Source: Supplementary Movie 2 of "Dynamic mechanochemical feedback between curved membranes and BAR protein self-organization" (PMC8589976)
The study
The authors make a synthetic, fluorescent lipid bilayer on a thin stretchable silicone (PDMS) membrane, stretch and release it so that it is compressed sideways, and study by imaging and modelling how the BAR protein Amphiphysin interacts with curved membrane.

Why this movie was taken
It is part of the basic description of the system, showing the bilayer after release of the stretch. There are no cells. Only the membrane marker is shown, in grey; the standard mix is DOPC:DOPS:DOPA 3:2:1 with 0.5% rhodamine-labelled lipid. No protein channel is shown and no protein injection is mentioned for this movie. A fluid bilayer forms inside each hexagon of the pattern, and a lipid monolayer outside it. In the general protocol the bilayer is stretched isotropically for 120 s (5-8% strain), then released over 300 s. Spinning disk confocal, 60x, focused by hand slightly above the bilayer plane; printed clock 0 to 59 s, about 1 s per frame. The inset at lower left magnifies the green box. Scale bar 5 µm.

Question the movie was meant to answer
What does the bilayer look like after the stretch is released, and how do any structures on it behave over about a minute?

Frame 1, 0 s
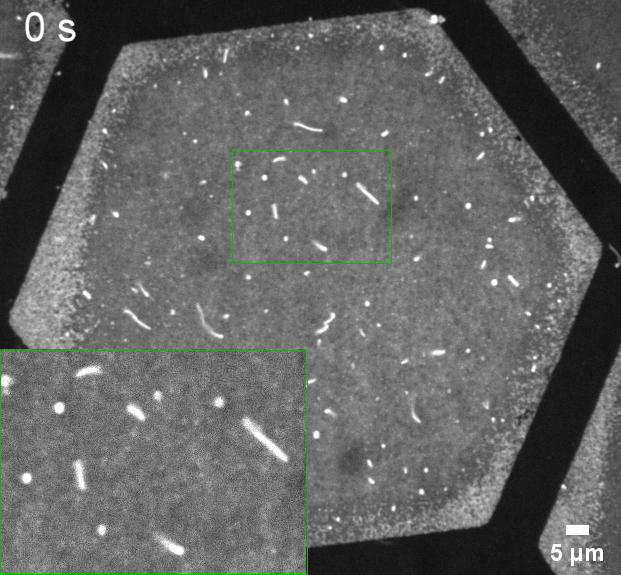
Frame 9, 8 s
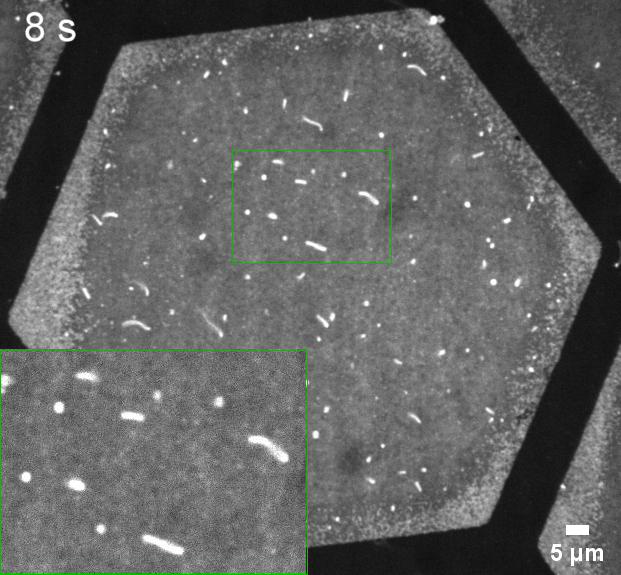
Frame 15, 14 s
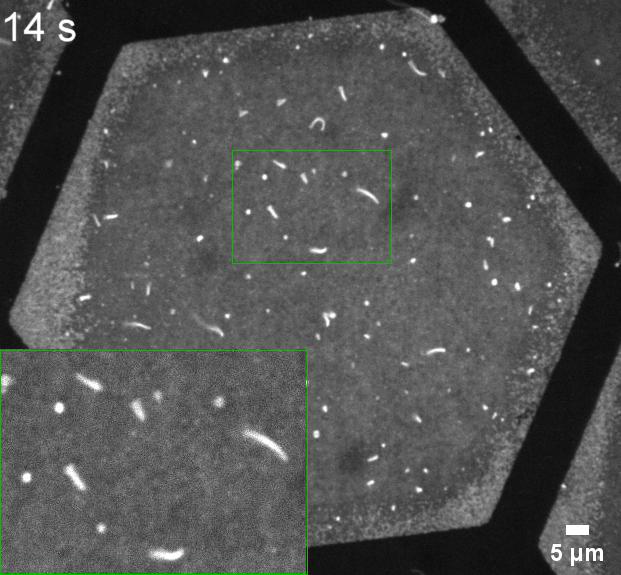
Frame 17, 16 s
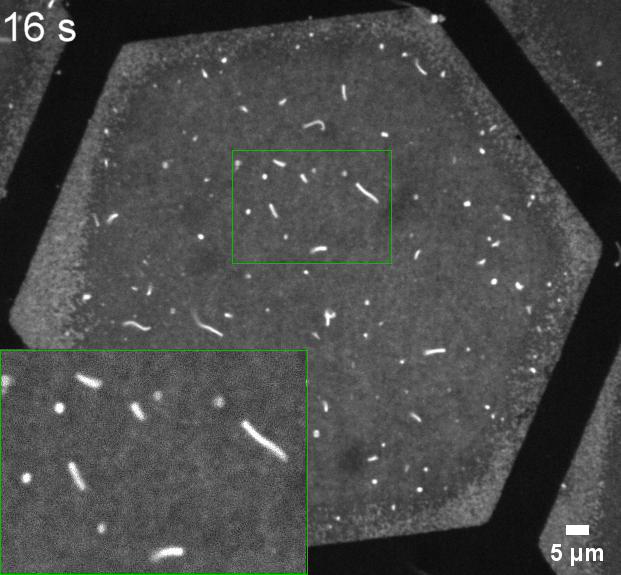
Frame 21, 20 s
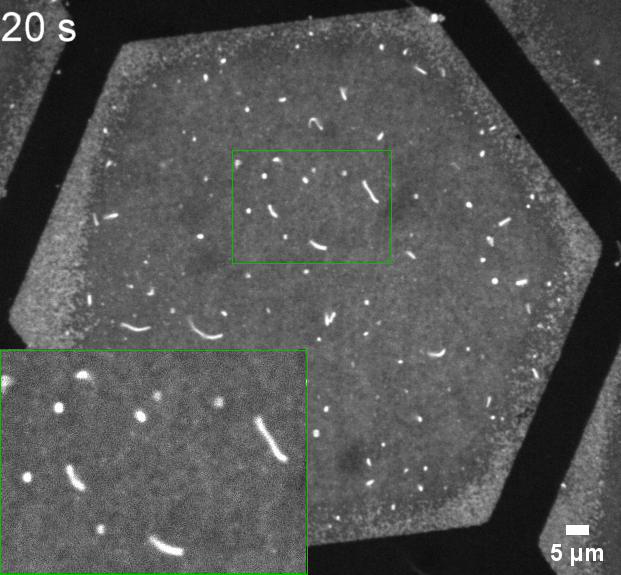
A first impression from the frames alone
Long tubes share a polarity: roots on the right, free arms mostly to the left or upper left. Seen: the long arc, rim-side tube, hooked tube, longest inset tube, bottom tube and lower-right tube each keep a right-hand or lower-right root while the free arm spends most of its time to the left. The left short inset tube does the same, clearly so when it lies flat at 44-53 s. Exceptions are short: the upper left inset tube is rooted on its left, the central inset rod ends pointing up-right, and the rod beside the large bright spot toward the right rim points left early and right late. Earlier notes read the motion as having no common direction. That holds for frame-to-frame bending, but the average direction looks biased. Inference: random hinged tethers should point all ways, so a slow flow or convection over the bilayer may lean the tubes, and thermal motion is added on top. The sample is small and was picked as the easily followed tubes.

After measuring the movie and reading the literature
Tethered membrane tubes lean one way
In one hexagon of synthetic membrane all ten of the longest anchored lipid tubes lean on average to the left, and in a sister movie loose membrane pieces drift along that movie's own lean direction, which suggests a slow unplanned current over the sample.

The movie shows lipid tubes anchored at one end in a supported bilayer, their free arms swinging in buffer. The first reader thought the long ones were rooted on the right and leaned left. In this one hexagon that is correct. In time projections each long tube paints a fan whose bright apex, the root, is at the right or lower right. Tip tracking gives 32 of 42 tubes pointing left on average, and 10 of 10 of the longest. Without the reader's own tubes, 12 of 13 longer ones still point left. An automatic finder weakens the effect but keeps it, 14 of 18 long objects. Shorter tubes alone are not significant, and two of the ten longest swing out of the left half for a third of the movie.

The cause is less certain. No free tracer was found in Movie 2, so flow there is inferred. The lean grows with tube length, is not radial, and is not accompanied by shared jitter: a constant bias with independent thermal motion. A rod in a current should gain order as length squared; the fit gives 1.85, but implied speeds range from 0.18 to 0.80 micrometres per second and the longest tube implies the lowest.

The best independent evidence is the no-injection control, Movie 3. Five of six tracked mobile fragments drift at 122 to 139 degrees, and the five longest attached tubes lean at 129 degrees. The drift, roughly 0.3 to 0.8 micrometres per second, is similar to the estimate for Movie 2; both are rough. Movie 1 leans to the lower left just after release, 20 of 27 tubes in the left half. Movie 5 leans weakly to the right. Movies 4 and 9 show no significant bias. A direction that differs between recordings argues against a camera or optical cause; two nulls argue against a universal effect.

I put a slow current at about 75% for Movie 2, with a lean built in at each root as the main rival at 15%. Whether a current would come from evaporation of the open droplet, heat, or motion left by release is untested.

The text passages, Fig. 1 and review-file passages I read do not report the lean. In the review file the authors say tubes would align with an imposed flow, which they avoided because tubes detach. Supplementary figures were unavailable. The physics is ordinary, so this is a new case of a known kind. Tubes might serve as flow sensors, and protein delivery modelled as pure diffusion might have a convective part, but that is speculation needing beads or a sealed chamber during injection.

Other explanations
1. Built-in lean at each root (asymmetric neck, pinning, or direction of release), about 15%: would explain steady single tubes, the fourfold spread in implied speed and the upper-left inset exception; does not explain the length dependence or the Movie 3 drift. Not directly testable here.
2. Chance or selection of easy tubes, about 4%: bias survives removal of the reader's tubes (12 of 13 longer ones left) and, weakened, an automatic finder (14 of 18).
3. Wrong roots, about 3%: long-tube roots are the persistent apex of a fan; several short ones are uncertain. In Movie 1 at least two of fifteen inspected roots sat mid-tube or on a bud, so its R is approximate.
4. Camera-fixed or optical tilt, about 2%: field in focus, neighbouring rods sweep full circles, direction differs between movies.
5. Radial squeeze or attraction to the rim, about 1%: no radial order (R 0.09).
A transient current left by release or refocusing is still flow and cannot be separated from steady convection; it is likely for Movie 1, filmed within about 15 s of refocusing.

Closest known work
Nearest opened: PMC8589976 (the source, with its review file). Same: these tubes, and the statement that they would align with an imposed flow. Different: no report that they share a lean when no flow is imposed, or of drift along that lean in the control; that is what is left as new.
PMC9687397 (opened by keyword): supported bilayers with connected tubules; no flow or alignment passage returned.
PMC9682619 (abstract only): evaporation-driven flow in sessile droplets; no membrane tubes.
PMC13217610 (abstract only): tube networks from supported membranes; alignment not mentioned in the opening shown.
Alignment of tethered filaments with flow is established knowledge. Eight searches returned no open paper on undriven lean of bilayer tubes; this is limited to titles and abstracts.

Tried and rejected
First-pass component roots merged neighbours and misplaced the arc root; replaced by hand-checked roots. Free drifters in Movie 2: none found; the streak at the bottom is another tethered tube. Radial order: rejected. Shared jitter: absent. Movie 4: three long tubes look left-leaning (-172, 153, 156 deg) but the test is null (16 objects, R 0.12), with false objects from a long moving fibre and the inset frame. Movie 5 looked isotropic in projection but numbers give a rightward bias (12 objects, R 0.62, p 0.008; median per-tube R 0.63 or lower), so it is not claimed as a null. Movie 9: 29 objects, R 0.20, p 0.33.

